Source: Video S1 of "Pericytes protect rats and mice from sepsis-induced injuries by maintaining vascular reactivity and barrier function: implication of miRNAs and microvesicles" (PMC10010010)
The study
The authors examine what pericytes, cells that wrap small blood vessels, do for vessel reactivity and leakage in rats and mice with sepsis, induced by cecal ligation and puncture or by lipopolysaccharide.

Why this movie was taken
It shows the vascular reactivity assay in the sham (non-septic control) group. The abdomen of an anaesthetised animal was opened and the ileocecal mesentery laid on a transparent stage, kept moist at 37 °C. A single unbranched mesenteric arteriole (chosen at 30-50 µm diameter, about 200 µm long) was filmed with a video camera in a single colour view; no fluorescent marker is described for this assay. It was tested with norepinephrine (10^-7 to 10^-4 mol/L) and acetylcholine (10^-3 mol/L). Printed labels name the stage: the first frame reads "Baseline", the last "Ach10^-3" (acetylcholine). Scale bar 50 µm. Frame interval and real duration are not given. The animal is probably a Sprague-Dawley rat, but the caption does not name the species.

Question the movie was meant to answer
Does the diameter of the arteriole change at each labelled stage, and if so, how and by how much?

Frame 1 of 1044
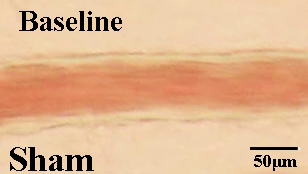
The vessel is a living mesenteric arteriole, one of the small resistance vessels that set how much blood reaches the gut wall. Its wall has an endothelial lining surrounded by circumferential smooth muscle, with sympathetic nerves at the outer border; these layers can't be told apart here. Haemoglobin provides the contrast, so the red cells fill a dense column about 45-50 µm wide, flanked by a pale band of roughly 10-12 µm. That band holds the wall and any red-cell-poor plasma lining it, in shares one frame cannot separate.

In arterioles generally, norepinephrine acts on α1-adrenoceptors, raising smooth muscle calcium and driving myosin to shorten the cells and narrow the lumen. Acetylcholine acts on endothelial muscarinic receptors, releasing nitric oxide and hyperpolarizing signals that relax the muscle. The assay therefore tests two things: whether the muscle can contract, and whether the endothelium can make it let go. Sepsis often blunts both, and this sham animal gives the healthy reference.

At baseline the arteriole is open and fairly uniform in calibre, with no focal constriction. The lengthwise streaks in the column suggest red cells in rapid flow, though one frame cannot prove it. The muscle probably holds some resting tone, leaving room to move either way, but only the drugs can show that.

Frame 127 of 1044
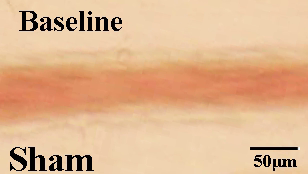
The arteriole is holding its resting calibre, with no drug stage yet labelled. Its outer wall borders remain about 70-72 µm apart. The red-cell column is slightly slimmer, about 42-45 µm against 46-47 µm at the start, but the wall has not moved inward with it and the vessel has slipped somewhat out of focus, so this small change is not evidence of constriction. An earlier, stronger blur passed without any lasting change in width.

Both wall borders sway together by one to two micrometres in a regular rhythm, which moves the whole vessel without changing its width. Breathing transmitted through the mesentery is the likeliest cause.

The streaks inside the column keep rearranging, which supports the earlier reading that blood is flowing, though neither speed nor direction can be read. The column's margin also shifts by a few micrometres while the outer wall stays put, so the inner pale band probably includes some plasma that red cells intermittently enter. Steady diameter fits smooth muscle at stable tone, but how much tone it holds remains untested.

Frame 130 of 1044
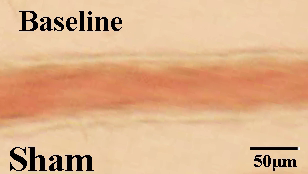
The arteriole is still at its resting calibre, and its smooth muscle gives no sign of having changed tone. The wall lines sharpen, yet the red-cell column is about 45 µm wide and the outer borders remain 70-72 µm apart, so the difference of two or three micrometres from the frame before lies within the column's ordinary scatter. The sharpening is therefore a return of focus and not a vascular event.

With the wall sharp again, the pale band is continuous on both sides and no segment is pinched, which argues against local spasm from surgical handling. The red-cell streaks have rearranged once more, consistent with continuing flow. This is the resting diameter against which the norepinephrine and acetylcholine responses should be judged.

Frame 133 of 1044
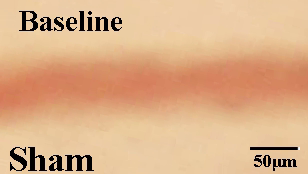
The arteriole shows no response that can be attributed to its smooth muscle, and the stage is still baseline. Both wall borders and the red-cell streaks vanish together within one frame and remain lost, while the blood column stays continuous at about 48 µm. A contracting muscle coat would narrow that column and draw the wall inward, not erase the wall, so the whole vessel has most likely left the focal plane. The column's slightly uneven margins can't be read as constriction or bulging while the wall is hidden.

The loss is abrupt and much larger than the gentle rhythmic sway seen before, so a single disturbance such as handling, fluid added to the surface or refocusing is likelier than breathing. Flow can't be judged here, but the haemoglobin shading is as strong overall as before the blur, so the lumen still holds its red cells.

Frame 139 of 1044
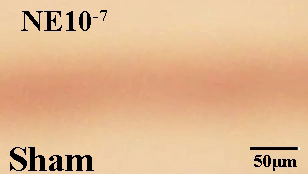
The arteriole has entered the first drug stage, norepinephrine at 10^-7 mol/L, but no response of its smooth muscle can be read yet. The blood column looks paler and broader, very roughly 60 µm between diffuse margins, but it was already fading and spreading before the label changed. Deeper defocus smears the haemoglobin contrast in just this way, so this is not evidence of dilation or blood loss. Both wall borders remain hidden.

The blur spans the stage change, so applying the drug solution probably shifted the mesentery or its fluid layer, though refocusing or a cut in the recording is possible.

In arterioles generally, topical norepinephrine must diffuse to the muscle while sympathetic terminals take some of it up, so this lowest dose often causes only modest narrowing. The test will be whether the refocused walls lie closer than the baseline 70-72 µm.

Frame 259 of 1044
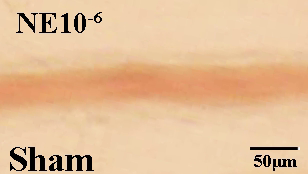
The arteriole's smooth muscle is contracting under the lowest norepinephrine dose, slowly and steadily. When the wall came back into view at 10^-7 mol/L, its outer borders lay about 64-65 µm apart, against 70-72 µm at baseline, so part of the narrowing probably happened while the vessel was blurred. During the same stage the borders close to about 62 µm and the red-cell column thins from about 44 to 35-36 µm along the whole segment, becoming paler as a shallower layer of haemoglobin would. The wall is softly focused again by the end, but comparable blur at baseline left the column near 44 µm, so blur does not explain the thinning.

α1-driven shortening of the muscle is the likely cause. The column loses more width than the outer border, as expected if a wall of fixed volume thickens inward while the lumen shrinks. If the column tracks the lumen, this loss of about a fifth would already roughly double the resistance of the segment.

The label has only just changed to 10^-6, and the column is about 35 µm on either side of the change, so the response seen so far belongs to the lower dose. Blood still fills the lumen and its streaks keep rearranging, so flow continues.

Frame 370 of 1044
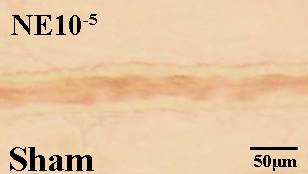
The arteriole's smooth muscle keeps contracting through the 10^-6 mol/L stage, and the constriction is now plain in the wall itself. With the borders sharp again, the outer wall spans roughly 45-50 µm, against about 62 µm when this dose was labelled and 70-72 µm at baseline, and the red-cell column has shrunk from about 35 to 21-25 µm.

The narrowing continues the decline already under way at 10^-7 without an obvious step, so slow drug entry and the higher dose cannot be separated. The 10^-5 label has just appeared, and its own effect can't be separated yet either. The whole visible segment narrows, as expected of a muscle coat contracting along its length, probably through α1-adrenoceptors. The pale band stays about 12 µm wide on each side although the vessel has shrunk, consistent with a wall of fixed volume bunching inward as the plasma margin thins. The crinkled outer border may be slack connective tissue or bunched muscle.

The column's margin is now ragged, and pale gaps interrupt it, probably plasma between unevenly packed red cells. That may mean sparser or slower flow: if the column tracks the lumen, halving it would raise resistance about tenfold or more.

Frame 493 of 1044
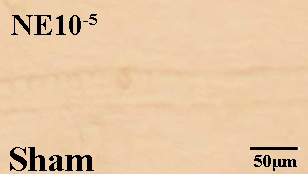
The arteriole has constricted further under norepinephrine at 10^-5 mol/L and lost its visible blood. The red-cell column first broke into separate clumps, then into single cells, and then vanished while the wall borders remained traceable, so defocus can't explain the loss. None of the last cells stays put: each appears at a new place along the lumen or is gone by the next view. Blood was therefore still moving, with ever fewer red cells, and did not stagnate in a closing segment.

The outer borders were about 38 µm apart when the last red cells passed and then closed a little more, to about 34-37 µm, roughly half of baseline. The upper border is scalloped, as circumferential muscle cells bulging under contraction could make it. The lumen is either nearly shut or holds only plasma; the steady passage of the last cells makes it likely that red cells were being held back upstream or at a narrow inlet. Perfusion of the tissue beyond has probably fallen sharply. Since the wall's volume should stay nearly constant, a wall filling the whole baseline pale band could not fit inside this smaller outline, so part of that band was probably plasma.

A round body drifts in from the tissue and passes over the vessel, turning from a pale-centred ring to a haemoglobin-dark bar and back. That is how a biconcave red cell would look while tumbling, so it is probably a loose red cell in the fluid above the mesentery. It approached from outside, so it did not leak from this vessel.

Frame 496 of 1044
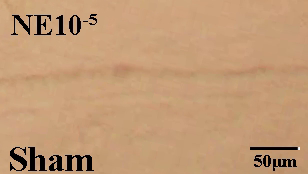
The arteriole stays strongly constricted and bloodless under 10^-5 mol/L norepinephrine, with no new smooth muscle response that can be trusted. The whole field darkens within three frames, tissue outside the vessel included, so this is a change in illumination and not haemoglobin returning. No red-cell column reappears between the walls.

The upper border keeps its place but loses its scallops, while the lower border fades and a fainter line emerges about 10 µm inside it. Taking that line as the wall would suggest sudden narrowing to roughly 24 µm, yet traces of the old border persist where it was, about 34 µm from the upper one. A shift in focal depth therefore explains it better; the line may be the inner wall surface or an overlying connective-tissue fibre. The round body blurs as it reaches the upper border, still on the course that has carried it across the vessel. It passes over the wall in the fluid above, which is no sign of a cell moving through it.

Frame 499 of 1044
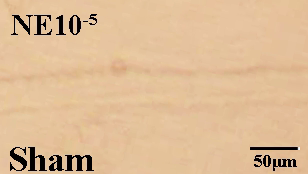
The arteriole is holding its strong norepinephrine constriction, with no sign that the muscle has tightened further or begun to let go. As brightness and focus recover, the lower wall border returns to its former place, leaving the outer borders about 33-37 µm apart, close to half of baseline. The fainter line persists inside it along part of the segment, so it is better read as an inner wall surface or connective-tissue fibre than as a new outer border. That supports treating the apparent sudden narrowing as a focus effect.

No red-cell column returns with the light, so the lumen is still closed or holds only plasma, and flow through this segment is probably minimal.

The round body is a distinct ring again, now on the upper border and moving outward, so it has floated over the whole width of the vessel. At about 14-15 µm it looks large for a rat red cell (about 6-7 µm), but isolated red cells inside this vessel also measured roughly 8-15 µm by the same scale bar. Its size therefore does not rule out a loose red cell.

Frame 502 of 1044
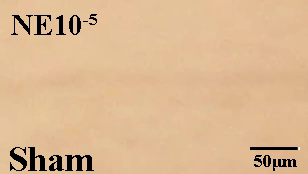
The arteriole shows no muscle response that can be read here, but the blur does support the view that its lumen holds very few red cells. Both wall borders and the round body vanish together within a single frame and are still lost two frames later, under the 10^-5 mol/L label. That fits the vessel leaving focus rather than its wall moving. The faint bands that remain seem closer together than the old borders, but they are too diffuse to count as further constriction.

When the baseline vessel blurred, haemoglobin absorption still left a broad, continuous column. Now only faint shading remains, as expected if the lumen is shut or filled mainly with plasma.

Norepinephrine at 10^-7 mol/L was also introduced during a blur, so the next dose may be going on now and disturbing the fluid or mesentery, though tissue motion or a cut could do the same. Whether the round body washed away or merely defocused can't be told yet.

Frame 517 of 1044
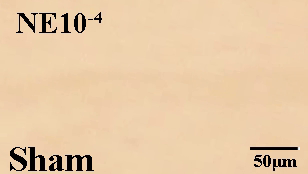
The arteriole has passed into the highest norepinephrine stage, 10^-4 mol/L, but its smooth muscle response can't be read because the wall is still out of focus. The faint shading along its course fades almost completely, then returns before the label changes. Fluid or tissue movement, or refocusing, explains that better than the vessel emptying and refilling. The stage change inside this blur supports my guess that the solution was being applied, though a cut remains possible.

No broad blood column returns. Blur spreads haemoglobin shading without removing it, and the total shading along the vessel is only a few per cent of baseline, as low as in the sharp views before the blur. The lumen therefore still holds almost no red cells.

In arterioles generally, this dose is near or above the maximum for α1-driven contraction. A muscle coat already shortened to about half its resting outer diameter probably has little left to give, so the refocused borders may lie close to the earlier 33-37 µm.

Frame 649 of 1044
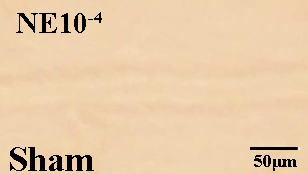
The arteriole is holding its near-maximal constriction, and 10^-4 mol/L norepinephrine adds little or no measurable narrowing. When the wall comes back into focus, its outer borders lie roughly 30-36 µm apart, overlapping the 33-37 µm seen at 10^-5, as predicted. They stay about there as focus softens again, so the later fading is not relaxation. The smooth muscle has probably reached its ceiling: receptors may be close to saturated, or the crowded wall may resist further shortening. The movie can't separate these.

Sharp walls with no red-cell column between them confirm that the lumen is still shut or holds only plasma, so little blood can be passing. Faint lengthwise lines between the borders could be inner wall surfaces folded together, but overlying fibres are as likely. The finely crinkled upper border fits a wall thrown into small folds as it shortens.

The round body is gone from the upper border, so it was probably loose and carried off by moving fluid. The remaining test is whether acetylcholine can reopen the vessel.

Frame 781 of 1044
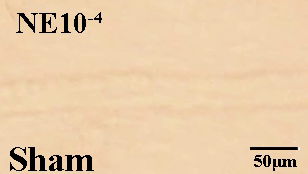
The arteriole is sustaining its maximal constriction under 10^-4 mol/L norepinephrine, with no further narrowing and no relaxation. Each time the wall sharpens, its outer borders lie about 31-37 µm apart, around half of baseline. Both borders drift together by a few micrometres, so the tissue has moved and the muscle has not changed length. No red-cell column reappears, so there is still no sign of reperfusion.

Smooth muscle in general holds such a contraction through continued calcium entry and through Rho-kinase, which restrains myosin phosphatase and keeps myosin active. Either may be at work here, but neither is visible. Some arterioles partly escape from prolonged norepinephrine; this one does not over the interval shown, though its real duration is unknown.

The upper border again looks beaded along part of its length, consistent with bunched muscle cells. The lengthwise lines between the borders come and go with focus, so they remain uncertain as folded inner wall. This stable plateau is the level against which acetylcholine can be judged.

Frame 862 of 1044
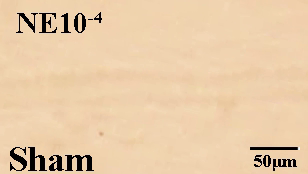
The arteriole gives no sign of relaxing under 10^-4 mol/L norepinephrine, although its diameter can no longer be measured reliably. Its borders soften gradually at roughly their former spacing, disappear altogether along with the surrounding tissue texture, then return only as diffuse bands. The faint lower lines now disagree on whether the wall is narrower or wider, so neither should be read as a muscle response. No red-cell column reappears, so there is still no sign of reperfusion.

Loss of the whole tissue view resembles the disturbances around earlier dose changes. Acetylcholine may be going on now, but the label is still norepinephrine and refocusing or tissue movement could do the same.

A dark speck about 4-5 µm across shows in the tissue beside the vessel while the wall is blurred. The same speck was visible in the same place earlier in this stage when focus shifted, so it is a fixed mark or deposit at another depth that comes and goes with focus. It is not blood newly escaped from the vessel.

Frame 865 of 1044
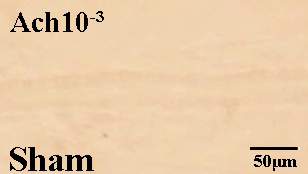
The arteriole has entered the acetylcholine stage, 10^-3 mol/L, still constricted and with no dilation yet. Just before the label changes its upper border sharpens briefly, and the borders that can be traced lie roughly 28-36 µm apart, about the norepinephrine plateau. They are faint and soften again, so small changes can't be judged. No red-cell column has returned. The label change just after the tissue view was lost fits my guess that solution was being applied, though a cut remains possible.

A lag would be expected: acetylcholine added from outside must cross the muscle coat to the endothelium, partly broken down by cholinesterase, before nitric oxide and hyperpolarization can relax the muscle. Any remaining norepinephrine would oppose this. True relaxation should move both sharp borders apart, ideally with red cells returning.

The dark speck shifts by a few micrometres together with the tissue around it, as a mark fixed in the mesentery would.

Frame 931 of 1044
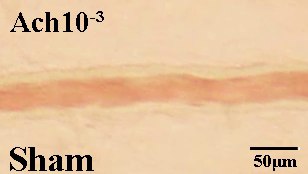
The arteriole is relaxing and blood is flowing back in under acetylcholine, so its constriction was reversible. It first stayed narrow and bloodless after the label appeared. Then single red cells and small clumps entered at one end and ran along the lumen in file, covering about 70 µm between one view and the next and about 120 µm over the following equal interval, so flow had a clear direction and was speeding up. The outer borders were then about 36-38 µm apart, at most a few micrometres wider than the plateau, and close to the width at which the last red cells had disappeared under norepinephrine. A small opening here, upstream, or both was evidently enough to let red cells through.

A ragged column about 16-22 µm wide followed, and is now smoother and continuous at roughly 26-30 µm. The outer borders have moved apart to about 45-50 µm. Because the wall itself widens, returning blood is not the only change; acetylcholine probably acts through the endothelium to lower calcium or calcium sensitivity in the muscle. Returning pressure may also distend the softened wall, and dilution of norepinephrine could contribute, since no wash control is shown.

Recovery is partial so far, well short of the baseline 70-72 µm outer width, though flow should already have risen steeply.

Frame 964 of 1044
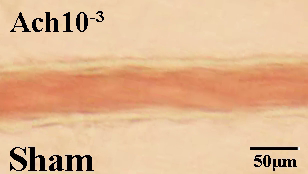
The arteriole has relaxed most of the way back toward its resting calibre under acetylcholine, and red cells now fill its lumen densely. The column widened along the whole segment, from about 26-30 µm to 40-44 µm, with faster widening early in the interval and slower widening later. The outer borders moved apart to roughly 60-65 µm, against about 70 µm at baseline, so the wall really opened. The muscle coat is probably lengthening as its calcium or calcium sensitivity falls, while returning pressure stretches it. The slowing suggests a new balance is near, though later frames must show it.

A pale gap opened briefly in the column and then filled, probably plasma passing between unevenly packed red cells. The column's deeper tint fits a thicker blood layer, perhaps with more cells. If the column tracks the lumen, this widening alone would lower segment resistance about fivefold.

Such recovery fits a working endothelium, but without a wash or endothelial blockade it cannot prove the pathway.

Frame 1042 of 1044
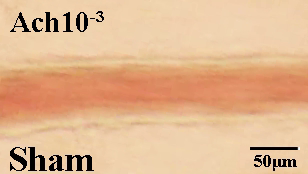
The arteriole has reopened to about its resting calibre under acetylcholine and is now holding there, which supports the new balance suggested by the earlier slowing. The red-cell column gained a few micrometres at most early in the interval, mainly toward one end, then settled at roughly 42-50 µm. The outer borders lie about 65-70 µm apart, close to baseline. A passing blur hides the wall, but similar spacing returns afterward, so it was not renewed constriction. The streaks keep rearranging, consistent with sustained flow.

The smooth muscle has probably stopped lengthening, with active tension again balancing distending pressure. The vessel does not clearly exceed baseline, so either it had little resting tone to lose or residual norepinephrine offsets further relaxation.

Over the movie, then, norepinephrine roughly halves the outer width and empties the lumen of visible red cells, mostly by 10^-5 mol/L, and the acetylcholine stage reverses this almost completely. That fits healthy muscle and endothelium, although washout remains an alternative.

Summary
A mesenteric arteriole sets blood flow to the gut by balancing smooth muscle tension against blood pressure. At baseline (frames 1-133) it is open, with outer borders 70-72 µm apart and a dense red-cell column of about 44-47 µm; the whole vessel sways rhythmically by 1-2 µm, probably with breathing. Norepinephrine generally contracts this muscle through α1-adrenoceptors. During 10^-7 mol/L (label by frame 139) the outer width falls to about 62 µm and the column to about 36 µm. During 10^-6 (frames 259-370) they fall to 45-50 µm and 21-25 µm. During 10^-5 (frames 370-499) the column breaks into clumps and then single moving cells, the last seen near frame 440, and the outer width closes to 34-37 µm. At 10^-4 (label by frame 517) it holds at about 32-38 µm while the walls are readable.

Under acetylcholine (label by frame 865), red cells enter from one end at about frame 903 and the borders separate, reaching 45-50 µm at frame 931 and 60-65 µm at frame 964. By frame 1042 the vessel has settled at 65-70 µm. Endothelium-driven relaxation probably explains this recovery.

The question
Yes, the diameter changes, and the movie answers clearly for the main responses. Norepinephrine roughly halves the outer width, from 70-72 µm (frames 1-129) to about 62 µm at the end of 10^-7 (frame 257), 45-50 µm at the end of 10^-6 (frame 366) and 34-37 µm at the end of 10^-5 (frame 493). The red-cell column narrows by about a fifth during 10^-7 alone, so the lowest dose is effective. The 10^-4 dose adds little or nothing (frames 571-781). The acetylcholine stage restores 65-70 µm (frames 931-1042).

The answer is partial for inner diameter once red cells vanish, and blurred frames such as 139 and 862 give no reliable wall width. The column declines almost continuously from 10^-7 into 10^-5, without a step at the labels, so each dose's share cannot be separated from slow drug entry. Cumulative doses, unknown timing and no wash control prevent a true dose-response curve or proof that acetylcholine alone caused the recovery.

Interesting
First, visible red cells vanish while the outer borders are still about 38 µm apart, and the last cells keep moving through singly and do not stall. That favours red cells being held back upstream or at a narrow inlet over a segment closing on stagnant blood, though the lumen may shut afterwards. A fluorescent plasma tracer plus imaging of the feeding vessel would distinguish them.

Second, red cells return when the outer borders are only about 36-38 µm apart, close to the width at which they were lost. This may mark a threshold opening for red-cell entry, either in this segment or in an upstream vessel that contracts and relaxes with it. I am fairly confident of the match in width, but not of the site. Simultaneous upstream imaging with labelled red cells would test it.

Third, the baseline column may not show the full lumen. If about 35 µm is a closed vessel of constant wall volume, the baseline wall would be only about 4-5 µm thick, leaving some 7 µm of apparent plasma on each side. In rat cremaster arterioles of about 35 µm the red-cell-free layer is 2-3 µm (PMC5864934). Part of the excess may be optical: the thin edges of a round blood column absorb little, so a column judged at half its darkness looks about 13% too narrow. This is speculative, since the outer line may be connective tissue. Labelled plasma, wall and glycocalyx would show whether column width underestimates the lumen.

